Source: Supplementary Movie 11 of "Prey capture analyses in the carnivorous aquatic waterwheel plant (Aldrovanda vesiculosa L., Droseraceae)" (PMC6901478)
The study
The authors use high-speed filming in the laboratory to look at encounters between the underwater snap-traps of Aldrovanda vesiculosa (Australian ecotype) and live water fleas, Daphnia longicephala. Touching trigger hairs inside a trap can make it snap shut.

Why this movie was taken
It is one of 14 recorded encounters (number 11). A single trap, cut from the plant's seventh whorl, was fixed by its petiole in modelling clay in a water-filled cuvette (3 ml), with about 5 animals per ml; this animal was 3 days old. Single greyscale transmitted-looking view through a stereomicroscope, no stain or fluorescent marker. A trap has two convex lobes joined by a midrib, with infolded, toothed rims; an enclosure boundary separates the outer one-layered from the central three-layered lobe region. Foliar bristles lie beside traps. The daphniid has second antennae (used for swimming), a compound eye and a tail spine. Recorded at 1,000 fps, played at 20 fps; no clock is printed, and whether all recorded frames are kept in this file is not certain. Scale bar 1 mm.

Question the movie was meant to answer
How do the animal and the trap move relative to each other during an encounter, and where does the animal end up?

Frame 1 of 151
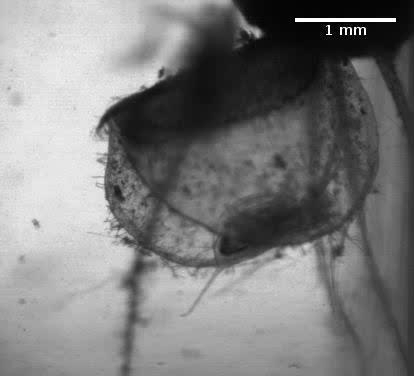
The living system is a snap-trap and a water flea in contact range. The trap's two thin lobes are joined by a midrib. The stiffer, three-layered central region lies along the midrib, and the one-layered outer parts end in infolded, toothed rims. From other work, bending a trigger hair leads to turgor changes in motor zones flanking the midrib and release of prestress; the midrib flexes and couples both lobes into one closing movement (PMC8150269), within roughly 20 to 100 ms (PMC9330566). Slower narrowing and digestion can follow. Recording at 1,000 fps should resolve whether the animal's swimming strokes can outpace that response.

Here the trap is still open and seen obliquely from the side. The dark upper band is probably the midrib with the thicker central region, ending in a free, pointed midrib tip away from the petiole; its irregular lower border is probably the enclosure boundary. The pale, translucent tissue below is the thin outer part of both lobes, overlapping in this view. The curved line crossing it is most likely the rim of one lobe, since it crosses the other lobe's outline and runs outside it, and the two rims lie about 0.4 mm apart at the end away from the animal.

The daphniid lies along the rims where they cross, head toward the petiole end, with an antenna's fan of bristles reaching past the rim there and its tail spine projecting past the rim at the other end. One projection cannot settle whether the body is fully between the lobes, and no hair contact is visible.

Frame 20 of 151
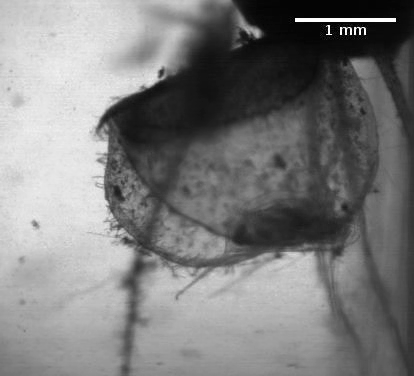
The water flea turns and surges along the pale lobes, while the trap stays still. Its body hardly shifts at first, then advances and tilts until its head swings down against the rim. The compound eye, a small dark spot at the leading end, travels about 0.3 mm over the last nine or so frames. The antenna's fan of bristles spreads beyond the rim early on and is gone from there by the end, leaving fine filaments near the head. This fits a power stroke of the second antennae, pushing the animal head first. The tail spine swings at the opposite end as the body turns.

Neither lobe narrows the gap, so there is no sign of motor-zone bending. Either no trigger hair has been bent enough, or the trap is still in its response delay; about 19 ms would have passed if every recorded frame was kept.

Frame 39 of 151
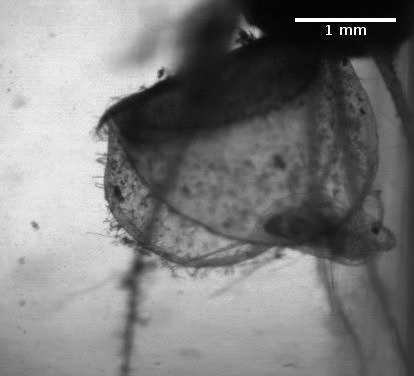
The water flea completes its thrust and glides to a stop, then recovers its antennae for another stroke, while the trap still does not respond. The head clears the lobe's end margin. The eye advances about 0.35 mm, nearly all of it in the first nine or so frames, then halts. At this small size water drag probably stops the body soon after thrust ends, though contact with the lobe could add resistance.

As the glide fades, an antenna swept back along the body swings forward over the head, and its branches reach ahead of the eye by the end. This is the recovery stroke. The thin rear projection is drawn back across the rim with the body, supporting its identity as the tail spine.

The lobes keep their separation and curvature, so about 38 ms in (if no frames were dropped) no closure is visible. Probably no trigger hair has been bent enough, though a very recent touch is still possible. The rear body still overlaps the lobe, so this is not yet a clear escape.

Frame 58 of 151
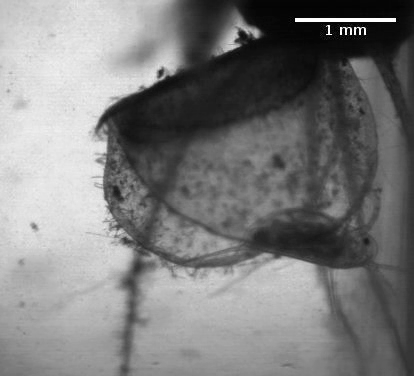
The water flea loses a little of the ground its stroke gained, then begins to turn, while the trap stays open and still. Its body slips backward, then moves toward open water below the rim, so the eye shifts about 0.14 mm in all. The retreat begins as the antennae finish their recovery: one spreads its branches in front of the head, the other arches along the outside of the trap's margin. At this scale, pushing an antenna forward through viscous water can drive the body back, though rebound from the lobe could add to it. The later movement gathers speed over the last ten or so frames, from roughly 0.006 to 0.01 mm per frame, and the arched antenna draws closer to the rim, so this is probably the start of a new stroke and turn, not passive sinking.

The carapace's curved outline also emerges more sharply, suggesting that the animal rolls or moves nearer the focal plane.

The gap and lobe curvature are unchanged, so the trap shows no closure at about 57 ms, if no frames were dropped. The flea's head remains beyond the trap's end margin, with its trunk still overlapping the trap: neither capture nor escape.

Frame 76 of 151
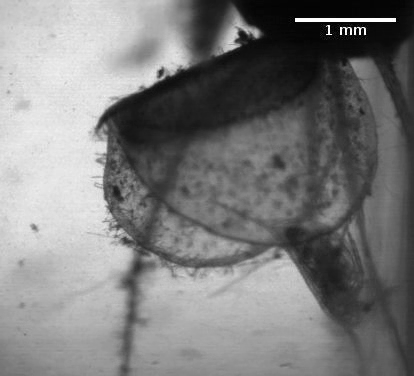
The water flea makes another power stroke that swings its head out of the trap into open water, while the trap still does not respond. The antenna arched beside the trap's margin is swept back, until its long branches lie beside the body and run toward the rim. As this happens, the body turns steeply and the eye travels about 0.65 mm, slowly at first and then at a nearly steady speed. The rear shifts only about 0.3 mm, so much of the stroke becomes rotation, probably because the antennae push unequally or brace against the rim.

The stroke does reach the plant: a tiny T-shaped outgrowth on the margin, beside the sweeping antenna, is pressed about 0.1 mm toward the rim and is still bent at the end of the interval. The antenna or the flow it drives probably bends it. It is more likely a two-armed trichome of the outer surface (known from other work, PMC9958864) than a trigger hair.

The turn also swings the tail spine up across one lobe's rim and over the thin outer part of the lobes, well short of the dark central region in this view. Its tip could come near a long trigger hair, but no contact is visible. The lobes hold their shape and gap at about 75 ms, if no frames were dropped. Most of the body is now clear; only the rear and spine overlap the trap.

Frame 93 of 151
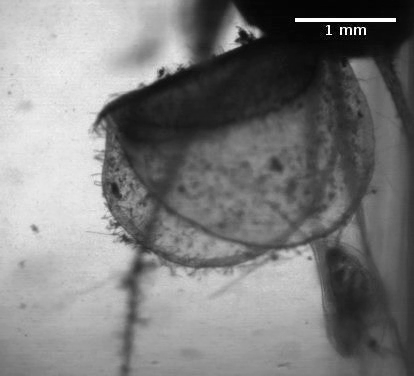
The water flea glides out of the trap, and at about frame 90 the trap itself begins to move. The power stroke's thrust is fading: the eye advances about 0.25 mm in the first half of the interval and roughly 0.15 mm in the second. The dense trunk clears the rim about midway, leaving the narrow carapace end and tail spine trailing across it. Beside the head a strand, probably an antenna, now stands out sideways. The small trichome bent by the stroke straightens again.

In the last three or four frames, the free midrib tip lifts by about 0.05 mm, the side margin nearer the animal draws in by about 0.03 mm, and the faces of the two lobes start moving in different directions. The surroundings stay put, so the camera did not move. This is probably the first bending of the midrib, and so the start of a snap. Water pushed by the stroke seems a weaker explanation, because neither earlier stroke moved the trap at all and this movement starts as the animal is slowing. The retracting spine still overlaps the thin outer part of the lobes and could have bent a trigger hair, but no contact is visible. The rims are still about 0.4 mm apart.

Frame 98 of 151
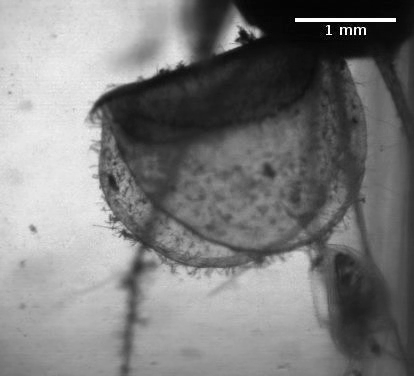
The trap snaps at its fastest here, while the water flea's body is already outside. The free midrib tip swings away from the opening by about 0.11 mm and the lobe face moves about 0.1 mm in only five frames, roughly 0.02 mm per frame; the margin nearer the animal draws in by 0.07 to 0.09 mm. With the petiole end fixed, the lifting tip turns the whole trap, but landmarks on the two lobes still move differently from each other: one face heads toward the opening, the other away from it. Away from the animal, the two rims close from about 0.41 to 0.34 mm apart. This fits a bending midrib that swings both lobes together, and the lack of rebound argues against rocking by the animal's wake.

The flea itself glides only about 0.07 mm at the eye. A pale branched strand now stands out beside its carapace. It hangs from a tuft on the trap's rim that was visible before the animal covered it, so the moving rim is carrying it into view; it is not an antenna. The tail spine still crosses the rim, so it remains a plausible trigger, but no hair contact is visible.

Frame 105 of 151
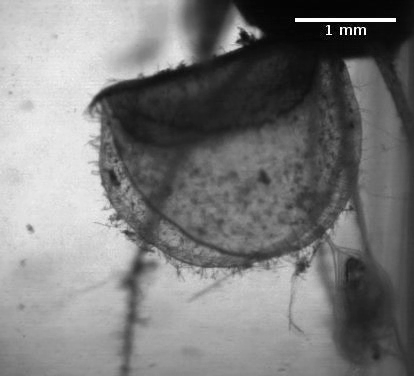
The trap keeps closing, now more slowly, while the water flea hangs outside with its narrow rear end still at the rim. The midrib tip rises only about 0.05 mm, the lobe face moves about 0.09 mm, and the margin nearest the animal draws in by another 0.05 mm. Away from the animal the two rims approach from about 0.34 to 0.24 mm, and near the animal they now almost coincide, with rim trichomes from both lobes lying along one edge. This steady, uneven motion, without rebound, fits both lobes turning about a bending midrib. A free particle in the water beside the trap is pushed a few hundredths of a millimetre away and does not return, probably by water displaced as the lobes move.

The flea gains little: its eye advances about 0.08 mm and its trunk tilts away. The tail spine disappears from view across the lobes and is visible only outside the rim, so its tip is probably hidden between or behind the converging margins. No new swimming stroke is evident.

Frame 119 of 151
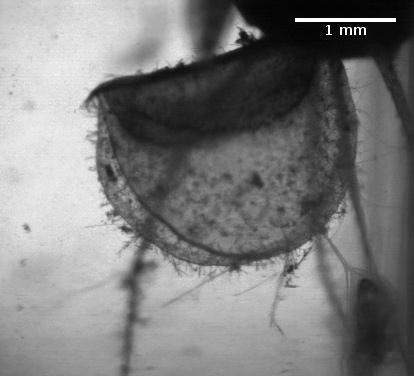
The water flea pulls its tail spine out of the trap's view while the lobes finish most of their closing behind it. Its trunk picks up speed and moves about 0.2 mm farther from the rim, and the eye leaves the field. That gain probably comes from a new power stroke, perhaps helped by water leaving the trap, though the antennae are not clearly visible.

The carapace end visibly tapers into the spine, which still reaches the rim, and its exposed length roughly doubles to 0.4 mm. The tip probably still lies between or behind the margins. The spine stays straight and lengthens smoothly, so nothing suggests the rims are gripping it.

The trap's movement fades to a near stop. The lobe face moves another 0.08 mm, mostly early, and the two rims approach from about 0.24 to 0.16 mm apart at the end away from the animal, while near the animal they stay aligned. Some 30 ms after the movement began, if no frames were dropped, most of the original 0.42 mm separation is gone. In an oblique view even a shut trap can show its two rims side by side, so a completed or nearly completed snap is the most likely reading. The body is already outside, so the snap comes too late to hold it.

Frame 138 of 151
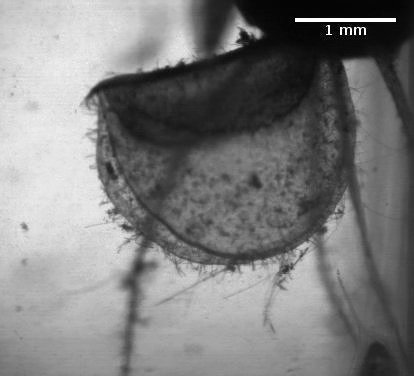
The water flea completes its escape: its tail spine slides off the rim and the whole animal is now in open water. The carapace retreats about 0.6 mm at a fairly steady pace, around 0.03 mm per frame, and the spine's free tip comes into view just outside the margin in the second half, ending about 0.4 mm away. The tip therefore still overlapped the rims while they were converging. The spine emerges straight, and the body makes no sudden jump as it clears, so the rims' teeth had probably not gripped it. Sustained thrust from the second antennae probably keeps the animal moving against viscous drag, but they are out of view.

The trap has passed from fast closing to a slow creep. The lobe faces and midrib tip shift only about 0.02 mm in 19 frames, in the same direction as before, and the rims stay about 0.15 mm apart at the far end. A trap whose margins have met, or nearly met, would slow like this, and the creep could be the beginning of narrowing. Passive tilting by the animal is unlikely, because the trap does not spring back as the spine leaves.

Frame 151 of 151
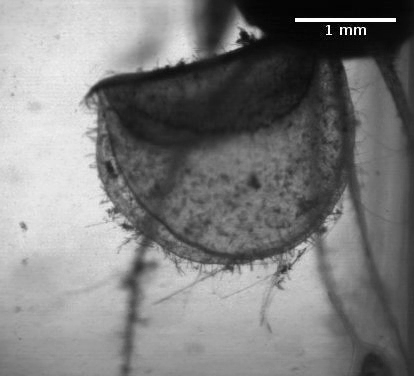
The water flea slows and turns in open water beyond the rim, free of the trap. Its dense trunk moves only about 0.1 mm farther away, against about 0.6 mm in the previous interval, as drag probably takes over once thrust fades. The tail spine drifts back and swings sideways until, about midway, it can no longer be told apart from a foliar bristle. It may lie in front of or behind the bristle, so contact is unproven, and nothing holds the animal.

The trap only creeps, its lobe faces and midrib tip shifting about 0.01 mm the same way as before, and the hanging tuft about 0.02 mm. It does not spring back even though the animal has left, which favours an active midrib bend over passive rocking. Some 60 ms after the motion began, if no frames were dropped, the rims almost coincide along the side nearest the animal and show only a narrow offset at the far end, as in a shut trap seen obliquely. A full or nearly full snap is the likely outcome, though one projection cannot prove that the rims touch, and no trigger contact is seen. The trap has probably closed empty, and the animal ends up outside, uncaptured.

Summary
Aldrovanda's snap-trap turns prey contact into movement. From other work, a bent trigger hair leads to turgor changes in motor zones beside the midrib, and the bending midrib swings both lobes together (PMC8150269). Here the water flea moved first. If one frame is 1 ms, its antennae drove it head first along the rims by about 20 ms, and its head passed the trap's end margin by 39 ms. It slipped back during recovery and began to turn (58 ms), then swung out on a second stroke (76 ms), its dense trunk clear by about 86 ms. The trap, motionless until then, began to move at about frame 90. It moved fastest around frames 93 to 101 and had nearly stopped by 119. In that time the free midrib tip lifted by about 0.25 mm, and the two lobe rims, about 0.42 mm apart at the end away from the animal, came to within 0.16 mm and nearly aligned elsewhere. Only a slow creep followed. A completed or nearly completed snap over about 30 ms is the best reading, within the 20 to 100 ms known from other work (PMC9330566). The tail spine cleared the rim by 138 ms.

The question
The movie largely answers this. The animal starts overlapping the open trap (frame 1), pushes its head past the margin (39–58), has its trunk outside by 86–93, trails its spine at the rim while the lobes close (98–119), and ends outside, uncaptured (138–151). The authors list this encounter as an unsuccessful capture. Trap and animal move in turn: the trap closes behind a body that has already left. Less clear is whether the rims finally touch, because one oblique projection can show two rims side by side even in a shut trap. No frame shows a trigger-hair contact, and absolute times assume that no frames were dropped.

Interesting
First, the flea's exit strokes precede visible trap movement, so escape was probably not a reaction to closing lobes. I am sure of the order, less of the cause; the flea may have sensed wall contact, or simply kept swimming. Comparing stroke timing in responsive and immobilised traps would test this.

Second, the trap moves quickly for roughly 30 ms, then creeps without rebound. The midrib tip swings while the petiole end stays fixed, and the lobes move relative to each other, so this is more than a tilt of the whole trap. I am fairly confident it is active midrib bending. Two-camera filming with tracked midrib and rim points, plus electrical recording, would show whether the rims seal.

Third, what triggered it is open. During the second stroke, 20 to 25 frames before the trap moved, the sweeping antenna or its flow bent a small trichome on the margin, and the tail spine then swept over the thin outer part of the lobes. Either the antennae, the body or the spine may have touched a trigger hair unseen. The slim spine slid out straight as the rims converged, apparently ungripped. Filming hairs at higher magnification and comparing spined with spine-clipped animals would show whether spines affect triggering or escape.

